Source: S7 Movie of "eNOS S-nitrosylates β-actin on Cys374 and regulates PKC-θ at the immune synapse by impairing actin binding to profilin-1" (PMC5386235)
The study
The authors use human CH7C17 Jurkat T cells that meet antigen-presenting cells (Raji B cells pulsed with the superantigen SEB). They test whether nitric oxide affects actin and signalling proteins at the immune synapse, the contact between the two cells.

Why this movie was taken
It belongs to a set comparing wild-type and cysteine-mutant β-actin in live T cells; this one is wild-type β-actin with the nitric oxide donor Cys-NO (50 µM), added at 240 s, when the synapse was established. The T cell stably expresses mCherry-β-actin (red); the Raji cell carries no fluorescent label. Live confocal imaging at 37°C, one frame every 20 s, printed clock from -420 s to 600 s; zero is probably the start of cell contact, but the caption does not say so. Three panels of the same field: left, merge; middle, bright field; right, red fluorescence alone. No scale bar is visible in the frames supplied.

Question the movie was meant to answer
How is β-actin arranged in the T cell over time, before and after Cys-NO is added, and does the arrangement change?

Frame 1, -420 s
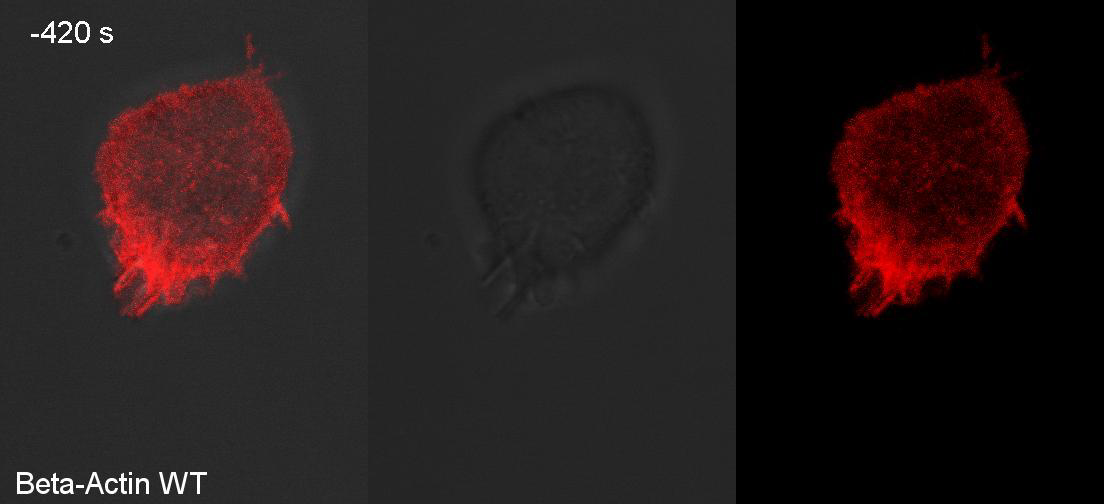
The system is a Jurkat T cell that will meet a Raji B cell carrying the superantigen SEB, which bridges MHC class II on the Raji cell to the T-cell receptor. In T cells generally, receptor signalling through Vav, Rac and WASP/WAVE drives Arp2/3 to build branched actin against the partner; the network spreads the contact, then flows inward and clears from the centre, leaving a peripheral ring that supports adhesion and moves receptor microclusters. Nitric oxide can modify cysteine thiols, including those of β-actin, so Cys-NO added to an established synapse tests whether this arrangement depends on that chemistry.

For now the T cell is alone in the field, with no Raji cell in bright field, so this is the pre-contact baseline. It is already polarised: mCherry-β-actin is concentrated at one end, where finger-like protrusions, also visible in bright field, extend outward, while the rest of the cortex carries a thinner layer and the interior, probably mostly nucleus, is dimmer. A thin process projects from the opposite end. The rich end is probably an exploratory front, though one frame cannot exclude a trailing uropod. The tag marks monomeric as well as filamentous actin, so brightness reports enrichment, not polymerisation alone.

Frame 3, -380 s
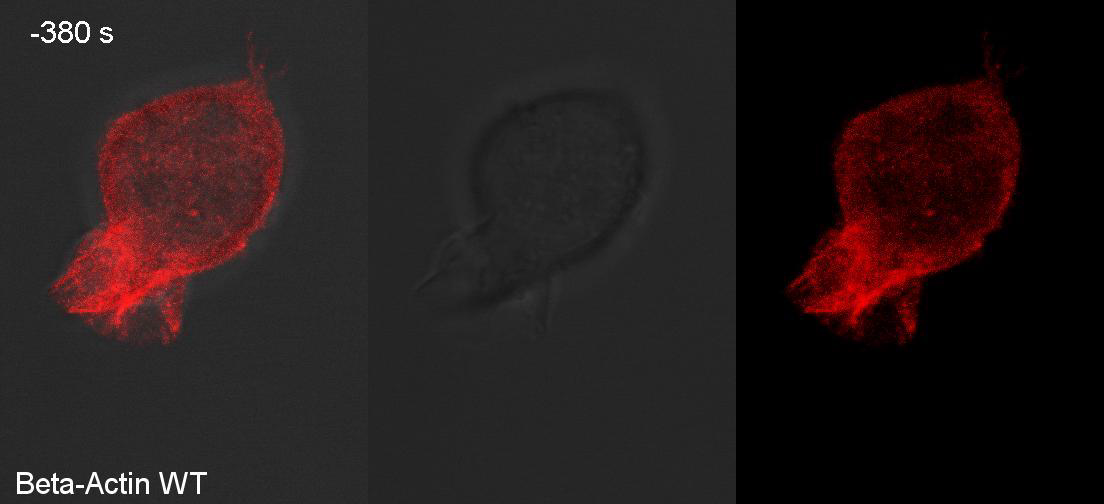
The T cell is pushing out its actin-rich end, which within 40 s turns from a cluster of separate fingers into broad, thin veils. By -400 s a sheet fills in around the fingers. By -380 s it has extended into a main lobe stiffened by straight ribs, with a second, fainter veil beside it. This supports the exploratory-front reading and weakens the uropod alternative, since this end advances while the thin process persists at the opposite pole, probably as a trailing attachment.

Such sheets in T cells are typically built by Rac–WAVE–Arp2/3 branching, with bundled filaments forming the ribs; that is probably the case here. β-actin is densest at the base and in the seam between lobes, which could reflect inward flow or simply folded, thicker membrane. The side spike shortens and disappears, so protrusion is becoming confined to one pole. The cell body barely moves, and no Raji cell is visible, so this remodelling needs no visible partner.

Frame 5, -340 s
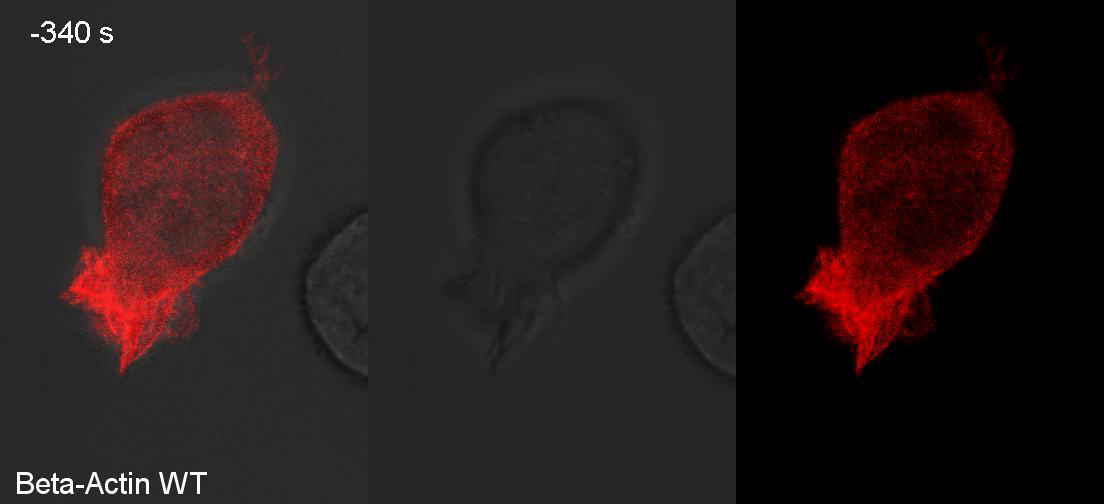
The T cell keeps rebuilding its front while a partner comes within reach. An unlabelled round cell, presumably the Raji cell, enters at -360 s and by -340 s has shifted by roughly a quarter of a T-cell width. The T-cell body hardly moves, so the Raji cell does the approaching, probably by passive drift, since this seems fast for crawling.

At the front, the broad lobe of -380 s breaks up by -360 s into separate ribs with a faint veil between them. By -340 s these have gathered into a shorter, denser, pleated fan, brightest in β-actin. Retraction and folding of the sheets, probably with actomyosin pulling, would explain this, though new assembly could contribute.

The fan's tip has swung slightly toward the Raji side, but the earlier reshaping makes chance likely. The flank facing the Raji cell has gained no β-actin, and a gap remains, so synapse formation has not begun. The branched tail process persists.

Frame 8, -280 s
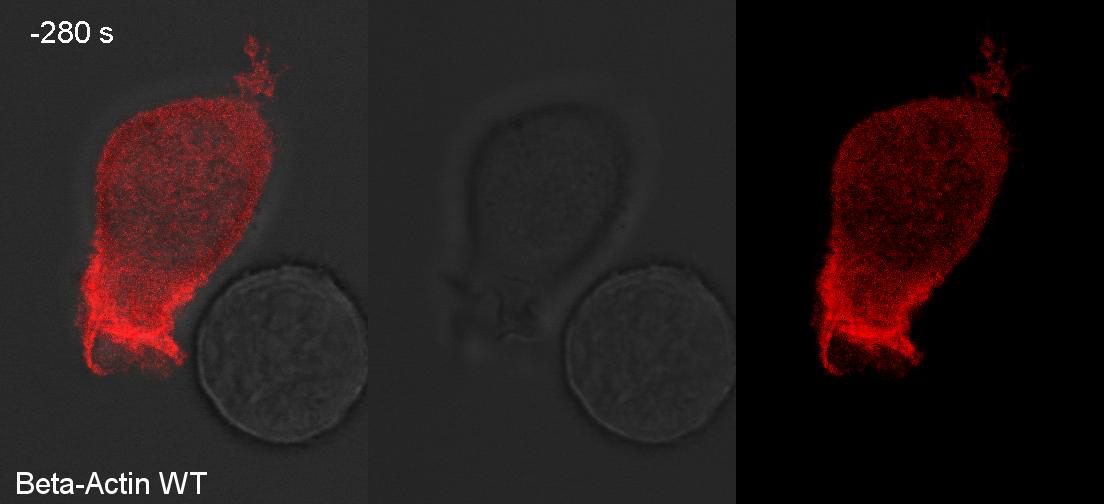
The T cell is reshaping its front from a pointed fan into a blunt, scooped end as the Raji cell arrives beside it. The central spike splits into fingers by -320 s and is gone by -300 s. By -280 s dense β-actin forms a band across the front, with a horn at each corner and a faint veil between them. The cell body lengthens into this region as a broad neck, so the front is probably being filled by cytoplasm as well as ruffling. The band could be actin gathered by inward flow at the veil's base, or a fold seen edge-on.

The Raji cell moves quickly until -300 s, then nearly stops close to the near horn. Tethering by a fine process could cause this, but so could the end of drift. A narrow gap remains in this plane, and β-actin is not selectively enriched on the facing side, so there is still no evidence of a synapse. The tail process persists, showing that polarity is unchanged.

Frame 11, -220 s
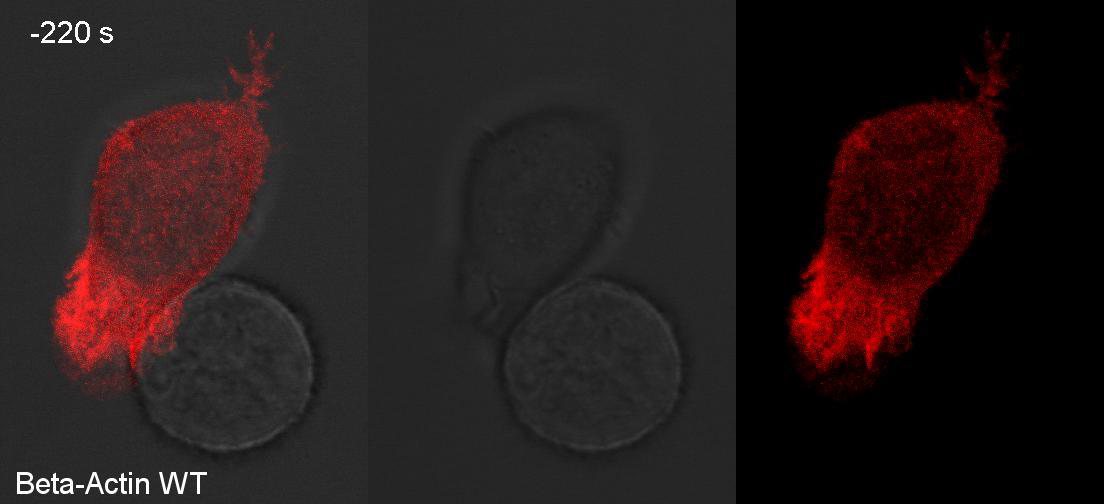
The T cell makes its first apparent contact with the Raji cell. At -260 s a β-actin-rich lobe at the near corner of the front reaches the Raji border, and by -220 s a ruffled lip overlaps that cell. Because bright field is not optically sectioned, the lip could lie above or below the Raji cell as well as press on it.

The Raji cell moves in until -240 s, then reverses slightly and settles against the T cell's neck. This change of direction after contact suggests adhesion or pulling by the T cell, although drift remains possible. The renewed approach also shows that the earlier pause was not the end of its movement.

The front's actin band breaks into folds, probably through continued branching and inward flow. β-actin stays densest on the side away from the Raji cell; only a short streak marks the contact border. The T cell is therefore probably probing rather than holding an organised synapse. The tail process persists, so polarity has not reoriented.

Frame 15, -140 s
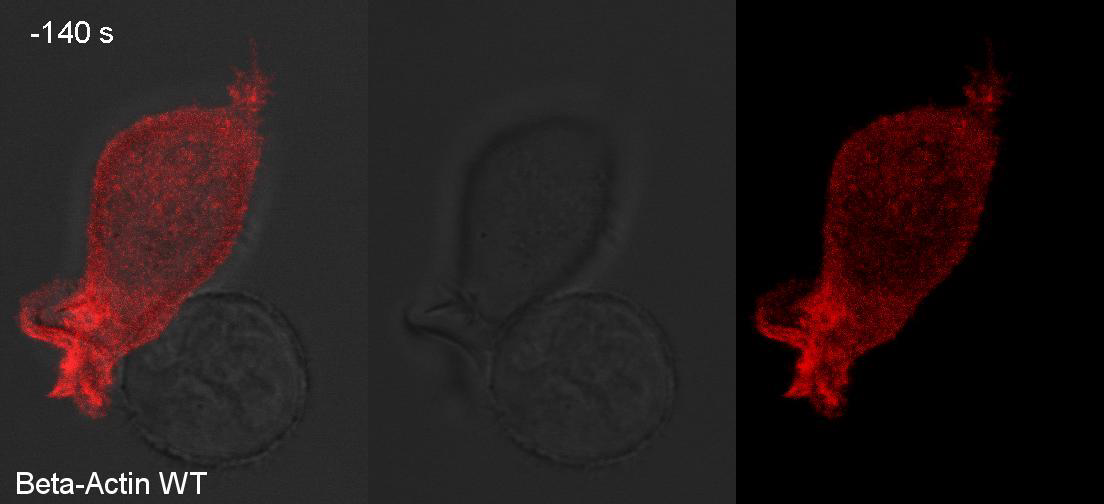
The T cell keeps its neck against the Raji cell but spends its actin on ruffling beside it, so contact has not yet redirected the cytoskeleton. The lip overlapping the Raji cell is gone by -200 s, and the neck instead lies nearly straight along the Raji border. Losing the lip that quickly supports probing rather than firm spreading.

The front then fans out, mostly away from the partner. Ribs and veils splay at -180 s, and a thin, rounded sheet extends from the tip by -160 s. By -140 s this sheet has collapsed into a curled ruffle and a dense, pointed stalk. Growth and collapse within about 20 s each suggest Arp2/3-driven protrusion that fails to anchor, then folds back, probably with inward flow or myosin pulling.

A thin β-actin streak marks part of the Raji-facing edge at -180 and -160 s, but has faded by -140 s, so signalling there is either weak or not yet sustained. The Raji cell shifts only slightly, and the tail process remains, shorter and more compact.

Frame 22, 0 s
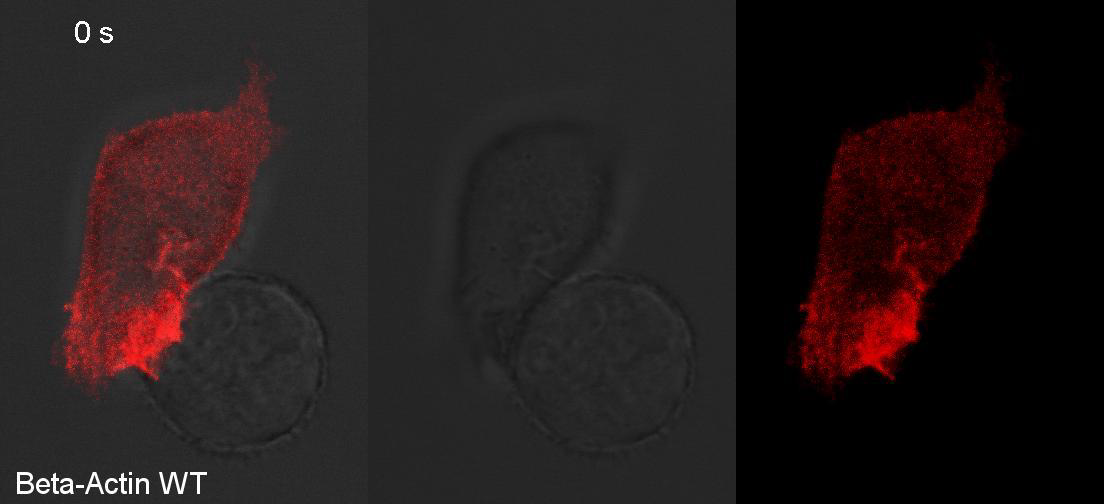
The T cell has now redirected its actin toward the Raji cell, the first convincing sign of an immune synapse. The free ruffles first fold back, leaving a short, blunt front by -100 s, and protrusion resumes by -60 s. A β-actin streak appears at the Raji border at -40 s and extends along it at -20 s. Between -20 and 0 s it becomes a dense patch with short spikes at its edge, now brighter than the far side of the front. This abrupt rise fits receptor-triggered Arp2/3 assembly, although a ruffle folded against the Raji cell could add brightness.

The patch is broad and filled, with no cleared centre, so it probably represents early spreading, perhaps seen obliquely. A curled β-actin structure near the contact, present from -40 s, is probably a surface ruffle.

Apparent contact began at about -260 s, so clock zero better matches this actin response than first touch. The tail persists with a broader base, so the old polarity is not fully dismantled.

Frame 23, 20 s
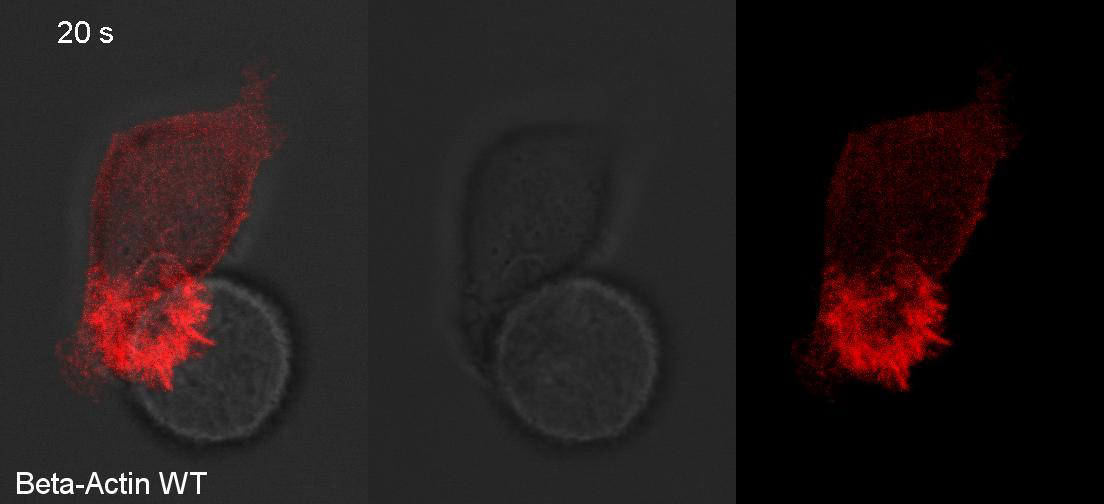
The T cell has reorganised its contact actin into a ring within 20 s. The filled patch now surrounds an actin-poor centre, and spikes radiate from its rim across the Raji cell. This strongly supports an immune synapse: branched assembly probably drives the rim outward, with bundled filaments in the spikes, while inward flow and depolymerisation clear the middle. That clearing was not watched directly, so a tilting contact now seen more face-on could also contribute.

The Raji cell makes that tilt likely. It shifts toward the T cell by about a sixth of its own diameter, and its thin dark border turns into a bright rim with a dark halo, so it has left its earlier focal level, probably rolling over the T cell as the adhesive contact pulls or tips it. Part of the ring lies outside the Raji outline, so some of that actin may be a folded front rather than contact.

β-actin in the cell body falls by roughly a quarter, and the tail and far front lobe also dim, consistent with recruitment to the synapse, though the focus change may account for some of it. The tail still persists. All this precedes Cys-NO.

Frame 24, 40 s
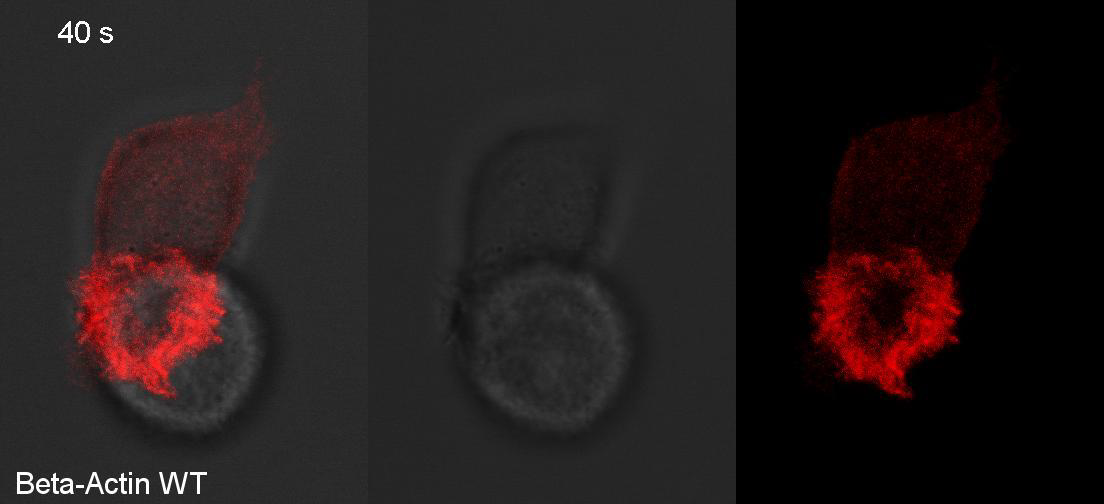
The T cell is maturing its synapse into a closed actin ring. The side nearest the cell body, which carried only a faint arc at 20 s, fills with dense β-actin. The ring widens modestly and its actin-poor centre enlarges, which strengthens the clearing interpretation. Arp2/3-driven assembly at the rim, with inward flow and disassembly in the middle, probably explains both, though a contact turning further face-on would also make the ring look rounder and more open.

The Raji cell shifts further under the ring, so most of the ring now overlies it. This weakens the earlier suggestion that the outlying part was merely a folded front. Adhesion and T-cell pulling probably draw the partner in, while its blurred outline suggests that it also moved in depth.

β-actin becomes fainter in the body and far lobe, consistent with continued recruitment or a changed focal plane. The tail narrows to a fine process but persists. Cys-NO is still absent, so this is the untreated ring.

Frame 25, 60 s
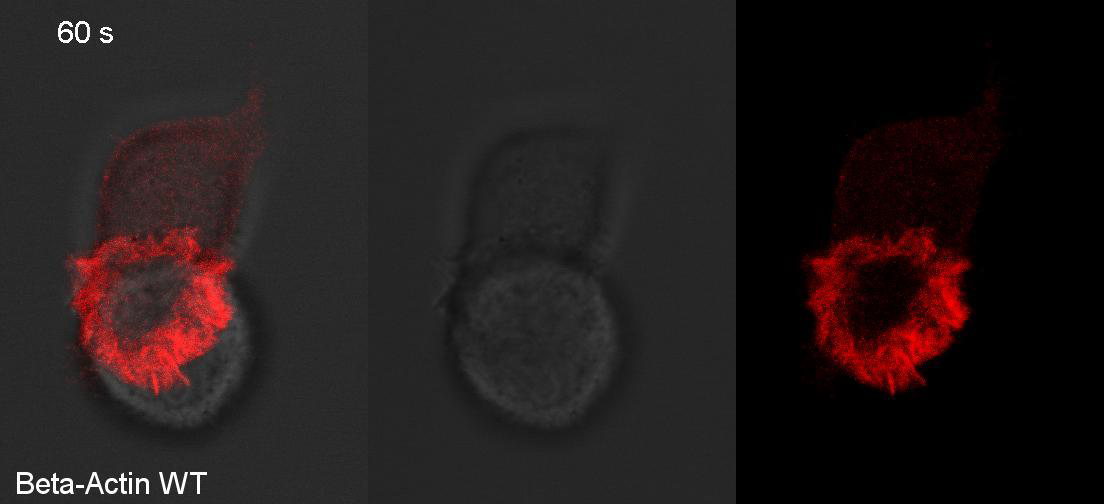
The T cell is clearing actin from the synapse centre faster than it is spreading the edge. The actin-poor middle becomes about one and a half times as wide and loses some more of its residual β-actin haze, while the outer ring widens only by about a tenth. Disassembly at the ring's inner border therefore probably outpaces the supply of filaments flowing inward, while Arp2/3-driven assembly maintains the rim. In other T cells, such clearing opens the centre to receptor clusters and secretion. A more face-on contact could also make the middle look wider.

The rim also becomes rounder: the pointed extension across the Raji cell is replaced by short spikes, and the notch beside it fills in. β-actin stays densest there and thinner next to the T-cell body, where the rim now projects beyond the Raji outline, perhaps as an unattached ruffle.

The Raji cell shifts only slightly, suggesting stable adhesion. β-actin in the T-cell body is now about half its level at 0 s. The body barely dimmed in the six minutes before contact actin assembled, so recruitment to the ring or a focus change explains this fall better than bleaching.

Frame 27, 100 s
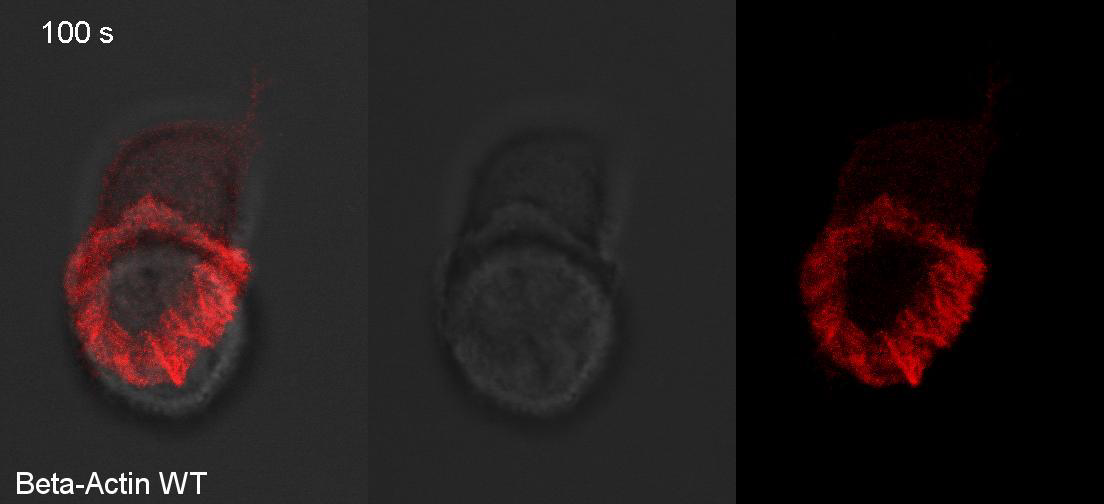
The T cell is now spreading its actin ring outward while keeping the centre clear, so assembly at the rim has caught up with clearing. The ring widens by roughly a tenth to a sixth and the actin-poor middle grows modestly. β-actin thins out over this larger area, consistent with a similar pool being redistributed, though bleaching or focus could also dim it.

Spreading is uneven. The edge farthest across the Raji cell hardly advances, while the rim on the T-cell side extends backward into a peak. Bright field shows a matching curved flap over the T-cell body, strengthening the idea that this part is a free, folded ruffle rather than contact.

Elsewhere the short spikes largely merge into a smoother edge, and radial pleats appear within the band, ending at one prominent point. These are probably filament bundles or membrane folds aligned along inward flow. The Raji cell shifts slightly toward the T cell, probably pulled. The tail remains as a thin thread.

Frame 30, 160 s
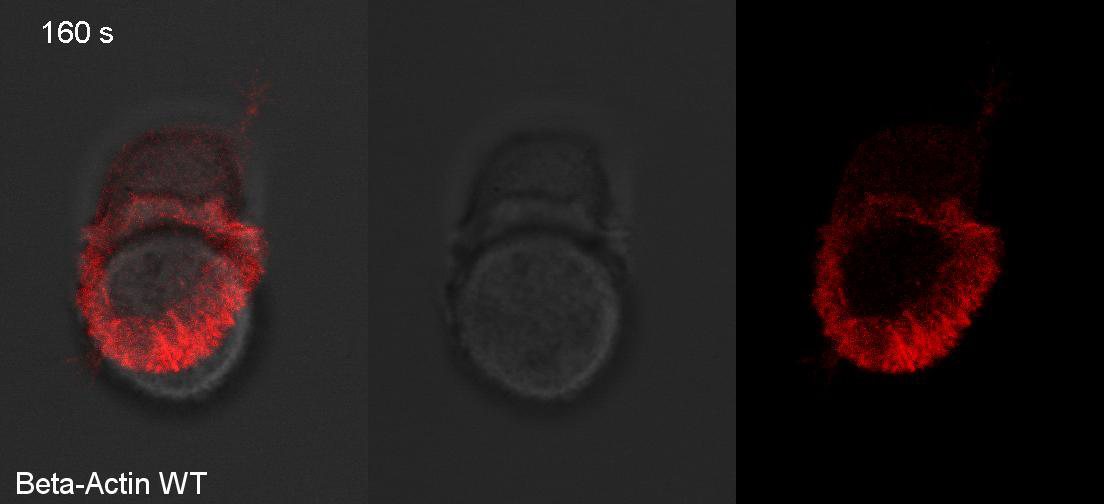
The T cell has stopped spreading and is stabilising its synapse, converting the ring into a lopsided one. The ring's overall size hardly changes while its actin-poor centre widens, mainly on the T-cell side. β-actin there thins to a narrow rim, leaving the densest, broadest band across the Raji cell.

The prominent point shortens by 120 s and merges into the margin by 140 s as the gap beside it fills. Fine, closely spaced radial streaks now run through this band to a more even edge, probably bundles embedded in an Arp2/3-built network with assembly and inward flow near balance; flow itself cannot be tracked at 20 s intervals.

The peak over the T-cell body flattens into a broad, faint strip matching the bright-field flap, which still fits a folding, unattached ruffle. The Raji cell and the ring's far edge shift together slightly toward the T-cell body, suggesting firm adhesion and probably pulling. The thin tail persists. This remains untreated baseline: turnover and asymmetry precede Cys-NO.

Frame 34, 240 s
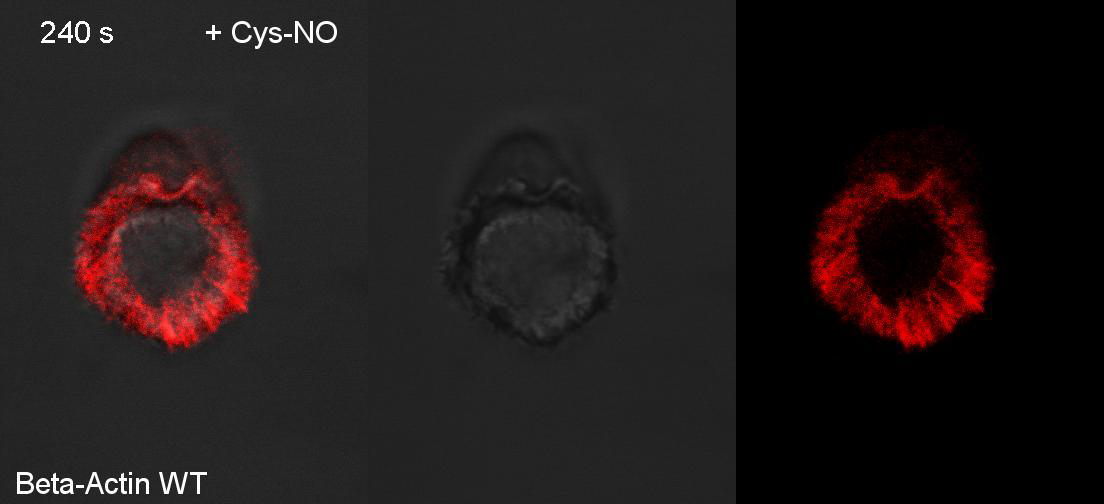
The T cell draws its partner over itself while its ring seems to open and then close again. From 160 to 220 s the Raji cell's far border moves steadily toward the T-cell rear by roughly a sixth of a Raji diameter, carrying the ring with it, while the T-cell rear stays put. Adhesion plus T-cell pulling would produce this, though rolling could contribute. The T-cell-side rim meanwhile thins to about half its brightness, leaving a broad crescent of radially streaked β-actin across the Raji cell. Weaker assembly on that side could explain it.

At 240 s, the frame marked for Cys-NO, a closed, brighter ring appears: the ring is slightly narrower across, the clear centre is smaller, and dense β-actin lies on the T-cell side, with a curled membrane fold in bright field. NO-driven assembly cannot be excluded, but within the same 20 s both cells' outlines change, the bright-field background darkens, and the tail and a fine tuft on the opposite side vanish. Adding the donor therefore probably shifted the focal plane or tilted the pair.

The thin T-cell-side rim seen before addition may thus partly reflect the plane sampled, and the ring at 240 s cannot be compared directly with the one at 220 s.

